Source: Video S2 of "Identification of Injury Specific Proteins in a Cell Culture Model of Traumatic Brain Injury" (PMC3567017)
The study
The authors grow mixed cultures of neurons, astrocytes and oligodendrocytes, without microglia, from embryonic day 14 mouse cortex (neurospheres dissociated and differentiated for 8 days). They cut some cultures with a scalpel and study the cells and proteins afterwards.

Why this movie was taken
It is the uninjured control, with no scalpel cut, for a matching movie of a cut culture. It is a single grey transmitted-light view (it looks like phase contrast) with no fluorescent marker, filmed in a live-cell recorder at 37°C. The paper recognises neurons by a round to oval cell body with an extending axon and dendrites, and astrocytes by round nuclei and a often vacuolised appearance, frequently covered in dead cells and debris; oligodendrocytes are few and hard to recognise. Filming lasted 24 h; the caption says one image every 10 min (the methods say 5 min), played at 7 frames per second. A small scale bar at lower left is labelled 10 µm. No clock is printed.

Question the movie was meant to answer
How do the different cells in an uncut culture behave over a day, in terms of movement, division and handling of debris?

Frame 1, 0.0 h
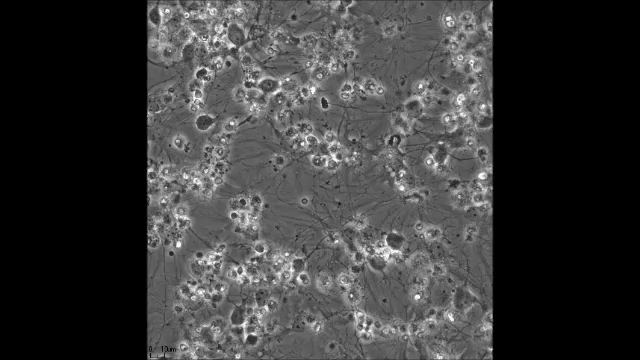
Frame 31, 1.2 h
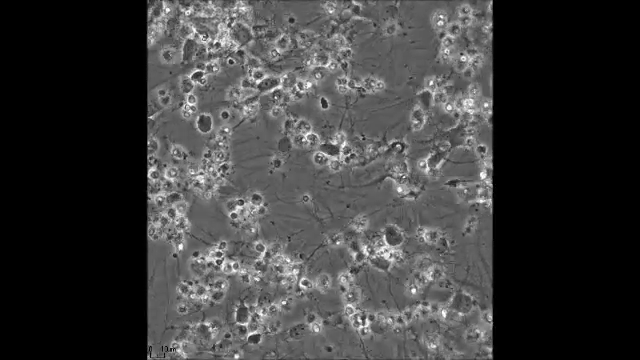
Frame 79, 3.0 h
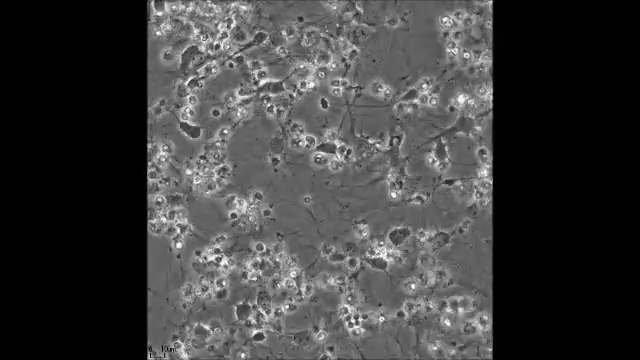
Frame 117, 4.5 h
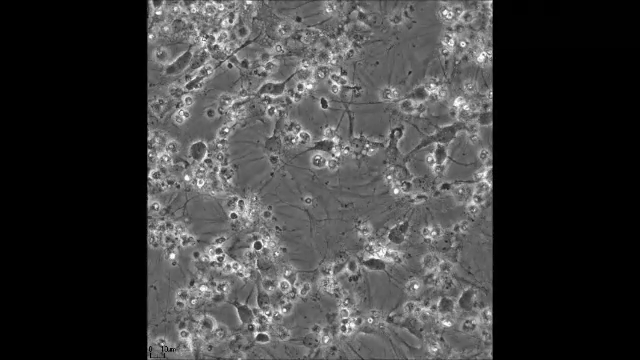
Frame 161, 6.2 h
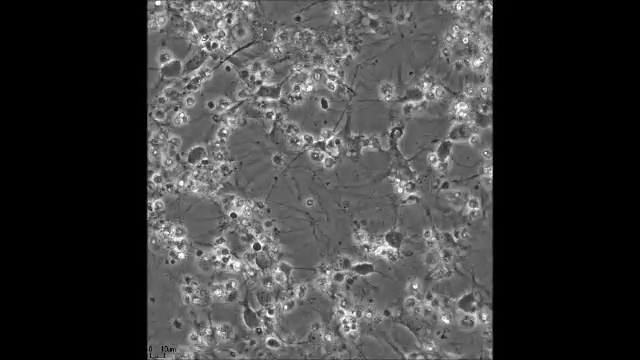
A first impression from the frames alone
One ring-shaped inclusion stays in the same cell all day, through collapse and regrowth, without visible digestion. Seen: the cell that starts as a hook around a pale centre still shows what looks like the same dark-rimmed ring at 6-9 h, 11-13 h, 18.4 h and 24 h. The cell meanwhile slims to a stalk, shrinks to a granular clump at 16.3 h, regrows a branching stalk and wraps compactly again. Inference: the notes looked for new uptake and found none, but this may be an uptake event that preceded filming and never matured. A giant fluid vacuole, or a sphere held in a surface cup, is equally possible. If internal, it would mean that absence of clearance reflects stalled digestion as well as absent uptake. Known: astrocytes in other work can hold engulfed material for long periods.

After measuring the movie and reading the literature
A ring-shaped inclusion that probably persists all day
In one stalked structure of an uncut mouse brain-cell culture, a pale dark-rimmed sphere is visible for the first 15 hours and again for the last 8, probably the same one, but the film breaks the track in between and cannot show whether it is swallowed debris, a fluid vacuole or a surface-held particle.

The question is whether one object stays in one cell for a day, and whether that means swallowed material is not being digested.

First, what failed or could not be tested. Following the object separately from the start and from the end gives paths that disagree at frames 399 and 403, so strict day-long identity is not shown. Internal position, cell type, uptake and digestion cannot be tested in unlabelled phase contrast.

What is seen: one object in one movie. In a small stalked head right of centre, a pale core about 2.5 µm wide sits within a dark rim about 5.7 µm across. It is followed for 90 images (to about 14.9 h) and again for 50 (from about 15.8 h); the 5 images between are ambiguous. On the joined path 143 of 145 images meet the ring criterion. Without tracking, it is found at its place in 35 of 37 sampled images, against 16 of 37 at the next most persistent site, although about six other ring-like spots occur per image. Core and rim sizes hold in every quarter, and core brightness shows no fall.

Evidence against the first reader's account: the ring is often an open arch in the early hours; 26 of 145 images resemble the average ring only weakly; core brightness differs across the gap; and the cell does not become a granular clump at 16.3 h, since the head simply lies sideways with core and stalk visible. I still think one object is likelier than two, about 80%, because size and place match on both sides.

What it is remains inference. The stalk runs into a vacuole-filled, granular mass like the debris-laden astrocytes the authors describe. A stored corpse fragment is my first choice at about 40%, a fluid vacuole is close behind at 33%: a vacuolated cell in the cut-culture movie carries similar pale spheres over many hours. A surface cup is also open. Persistence does not separate these, because free debris also lasts all day.

The parts of the source paper read and viewed do not report this object; its Figure S3 was unavailable. The biology is in print: the same laboratory, with this culture, showed engulfed corpses stored undegraded in astrocyte vacuoles for at least three days, and later wrote of storage for weeks. At most this adds one live example. Z-stacks with membrane, GFAP and pH-sensitive labels would decide.

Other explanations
Long-lived fluid vacuole, about 33%. For: smooth pale core; similar pale spheres in the mass below and in a vacuolated cell of Video S1. Against: the rim here is darker than around most of those.
Particle held in a surface cup or wrapped by a process, about 17%. For: open arch in the first hours; outside debris also lasts, as a free-lying ring at (304,201) and a bright body near (431,165) stay bright all day. Against: it does not detach in the two tracked stretches.
Other (for example a refractile part of a small dying cell), about 10%.
Separate question, one object or two: replacement during frames 389-407, about 20%. For: the independent half-tracks part at 399-403, match falls to chance, frame 407 is split, core brightness differs across the gap. Against: same core and rim size on the same stalk before and after; a head tilting out of focus would look the same.
Video artefact: rejected. Background shift is 1 px or less; repeated frames were removed.

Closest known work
Nearest: PMC3312890 (opened in passages), same laboratory and culture. Engulfed corpses lie in liquid-filled vacuoles in astrocytes, do not turn pHrodo red and are not degraded in 3 days; BrdU-labelled corpses remain after 2 further days; time-lapse shows debris appearing in a vacuole, and it says time-lapse could not settle whether all corpses were inside the membrane. Left as new: only one unlabelled example in a remodelling stalked head, if it is a corpse at all.
PMC4865996 (opened in passages): same group; dead cells stored in astrocytes "for weeks", at intracellular "garbage dumps"; amyloid-induced giant vacuoles in time-lapse, up to about 50 µm. Differs: amyloid treatment and much larger vacuoles.
PMC10276914 (abstract opening only): human astrocytes fail to fully degrade dead neurons with tau.

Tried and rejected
A greedy tracker lost the ring at frames 359-407; replaced by a whole-movie path, which bridges gaps by design, so the halves were then tracked independently and disagreed at 399-403. A first drift test used wrong coordinates; replaced. A filled-outline test for "ring inside the head" failed: its fill is broken by rim gaps, so the core counts as inside in none of the first 12 images and 43-69% after frame 159; it settles nothing. Start-image detection mostly found scale-bar text and frame edges, and its apparent uniqueness did not hold when all times were sampled. "Clump" at 16.3 h rejected. A search for phagocytic neuronal precursors gave nothing relevant.

